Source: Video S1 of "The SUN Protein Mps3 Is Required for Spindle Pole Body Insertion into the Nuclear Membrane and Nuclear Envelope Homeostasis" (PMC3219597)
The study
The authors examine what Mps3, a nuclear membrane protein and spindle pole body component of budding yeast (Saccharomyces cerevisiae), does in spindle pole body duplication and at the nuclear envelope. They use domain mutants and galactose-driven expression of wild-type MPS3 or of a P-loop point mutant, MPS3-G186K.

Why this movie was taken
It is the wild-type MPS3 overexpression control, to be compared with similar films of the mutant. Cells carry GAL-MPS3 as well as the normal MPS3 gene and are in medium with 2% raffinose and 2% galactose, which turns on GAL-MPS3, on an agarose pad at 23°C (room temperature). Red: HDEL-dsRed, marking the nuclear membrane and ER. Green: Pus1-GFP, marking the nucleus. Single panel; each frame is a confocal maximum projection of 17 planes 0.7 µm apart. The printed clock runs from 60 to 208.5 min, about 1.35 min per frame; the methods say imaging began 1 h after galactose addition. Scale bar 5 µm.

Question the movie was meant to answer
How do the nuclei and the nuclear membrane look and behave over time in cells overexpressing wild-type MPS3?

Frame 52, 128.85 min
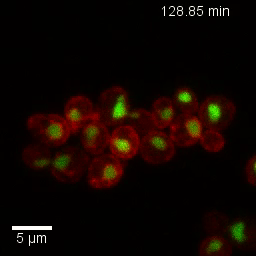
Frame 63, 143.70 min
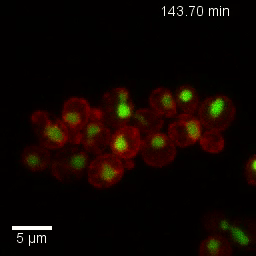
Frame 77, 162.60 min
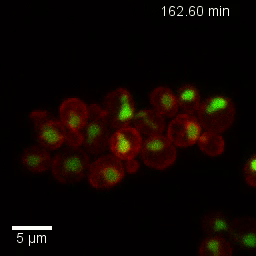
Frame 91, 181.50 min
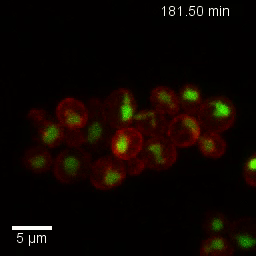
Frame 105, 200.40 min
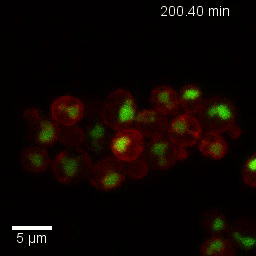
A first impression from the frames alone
One nucleus sends a thin, nucleoplasm-poor process into its bud; the process arcs, kinks sharply and never fills in about 90 min. Seen: from about 119 min a narrow process with dim Pus1-GFP and HDEL enters the bud. It lengthens, arcs through the bud around frames 79-82 and has an almost right-angled bend by frames 85-91, while most Pus1-GFP stays in the mother. Earlier nuclei swelled at the bud end within minutes. Inference: a spindle pole body or another envelope site may be dragged along the bud cortex by cytoplasmic microtubules without the chromosomes following, for example after failed pole duplication or faulty chromosome attachment. A buckled anaphase spindle or a tube of surplus envelope are alternatives. This is notable in a film intended as the wild-type control.

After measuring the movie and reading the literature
Stalled yeast nucleus threads only a sliver budward
In 1 of 7 buds seen receiving a nucleus in this film of yeast overproducing Mps3, only a thin, membrane-marked strand came through; it bent and flattened over about 90 minutes without forming a normal-looking bud nucleus before the film ended, and its cause is untested.

The tests that would name the cause could not be run: no pole, tubulin or chromatin label was filmed, there is no uninduced film, and my calls are spent.

A budding yeast nucleus divides inside an intact envelope, and one end is threaded through the bud neck and swells on the far side. In 1 of the 7 bud entries I identified here, that swelling does not come before the film ends. A nub leaves the neck-facing corner of the mother nucleus at about 117-119 min, some 44 min after budding. It reaches 1.4 um at frame 47 and 3.9 um at frame 78, with small reversals, arcs, and kinks sharply. Peak Pus1-GFP stays at 0.14-0.28 of the mother's for 89 min, while 5 of 5 measured neighbours reached 0.66-0.87 within 8-24 min. HDEL is raised along it.

Several measurements soften 'never fills'. Its share of Pus1-GFP climbs to about 20%, a level that overlaps normal bud A. Its mean green roughly doubles. It broadens into a folded sac after frame 98. What stands is narrower: no normal bright bud nucleus formed in about 90 min.

Cell D showed a similar membrane-rich, nucleoplasm-poor strand for about 20 min and then filled, so this looks like a prolonged first step. A pole or nearby envelope drawn in by microtubules while the chromosomes lag is my best guess (about 40%). The paper reports monopolar spindles in 14% of large-budded GAL-MPS3 cells at 30 C, but 86% bipolar. Surplus envelope entering the bud is nearly as likely (about 35%): 17 of 34 GAL-MPS3 nuclei have extensions, other nuclei grow tails, and late broadening fits it better. Dimness and high membrane-to-content ratio follow from thinness alone, so chromatin exclusion is not shown.

One cell of Video S5, mutant plus terbinafine, looks alike by eye; my measurement there failed. None was seen in surveys of S2-S4. Within wild-type overexpression this remains one cell.

The source mentions 'a few extensions and protrusions' late, but not this event in the passages read; Figs 2, 3 and 5 were opened. The nearest paper opened describes envelope spanning the neck for hours in Cdc20-depleted cells, with chromatin shuttling. Esc1 extensions stay in mothers, and arrested cells make bending fingers. One lead could not be read.

I rate it a real, modest new case of a known kind, and a caution about this control film. Labelled poles, tubulin and histone, with and without galactose, would decide.

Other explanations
1. Surplus envelope or a flare/lobe entering the bud with no pole at its tip, about 35%. For: tails on other nuclei late in the film; extensions in 17 of 34 GAL-MPS3 nuclei by EM at 30 C; strand becomes sac-like with more membrane signal; finger-like projections that bend to loops occur in mitotic arrest. Against: it starts at the neck-facing corner about 44 min after budding and crosses the neck.
2. Elongating, buckling spindle in a thin sleeve, about 12%. For: arc and kink; mother nucleus stretched on its far side. Against: slow growth, later collapse to a sac. No tubulin label, so untested.
3. Very slow but otherwise ordinary entry, cut off by the film's end, about 8%. For: share and mean green rise with time; cell D's delay. Against: 89 min at a peak of 0.28 or less versus 8-24 min for A-E (5 of 5).
4. Light damage, overlap or display artefact, about 5%. Overlap and bleed-through are unlikely; light damage is untested. The red excess may be inflated where the surround ring reaches outside the cell.

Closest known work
Nearest opened: PMC5365125, Cdc20-depleted cells; the envelope spans the neck and spindle, poles and chromatin shift across it for hours, attributed to cytoplasmic microtubules. Same: prolonged envelope through the neck without division. Differs: there the chromatin mass shuttles; here the bulk stays in the mother and only a thin process persists, under Mps3 excess.
PMC3219597 (source): extensions in half of GAL-MPS3 nuclei and some monopolar spindles; no bud-directed stall in the passages read.
PMC2222239 (opened): Esc1 excess gives chromatin-free envelope extensions, sometimes ring-like, but excluded from over 95% of daughter nuclei.
PMC10298490 (review, opened): finger-like projections that bend into loops during mitotic arrest, nucleolar; nucleolar content is untested here.
PMC3516490 (opened): mps3 SUN-domain mutants; no such process in passages read.
PMC3639054: recalled lead, not in the open collection, unread; it may already describe an envelope-led bud extension.
Left as new: one time course of a thin bud process persisting about 90 min under wild-type MPS3 overexpression.

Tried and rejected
Green-to-red bleed-through: unlikely, red excess per unit green is higher than in the brighter mother. Unrelated overlapping cell: rejected, grows from the mother nucleus inside its own bud. Repeated frames or green bleaching: rejected. Thin tube throughout: rejected, broadens late. 'Earlier nuclei filled within minutes': partly wrong, D and E took about 24 min. 'Dragged along the cortex': not measured. Bud share as a discriminator: failed, bud A overlaps X.
Unusable numbers: a check frames 88, 94, 96, 100 (masks leaked or failed; frame 52 undetected); a check frames 44-46, 52, 53 (neighbour cell captured); a check late values for A, B and E (fixed ROIs drifted onto neighbours); a check S5 numbers; a check fitted amplitudes, and its widths and contours near the neck may include the mother's edge.

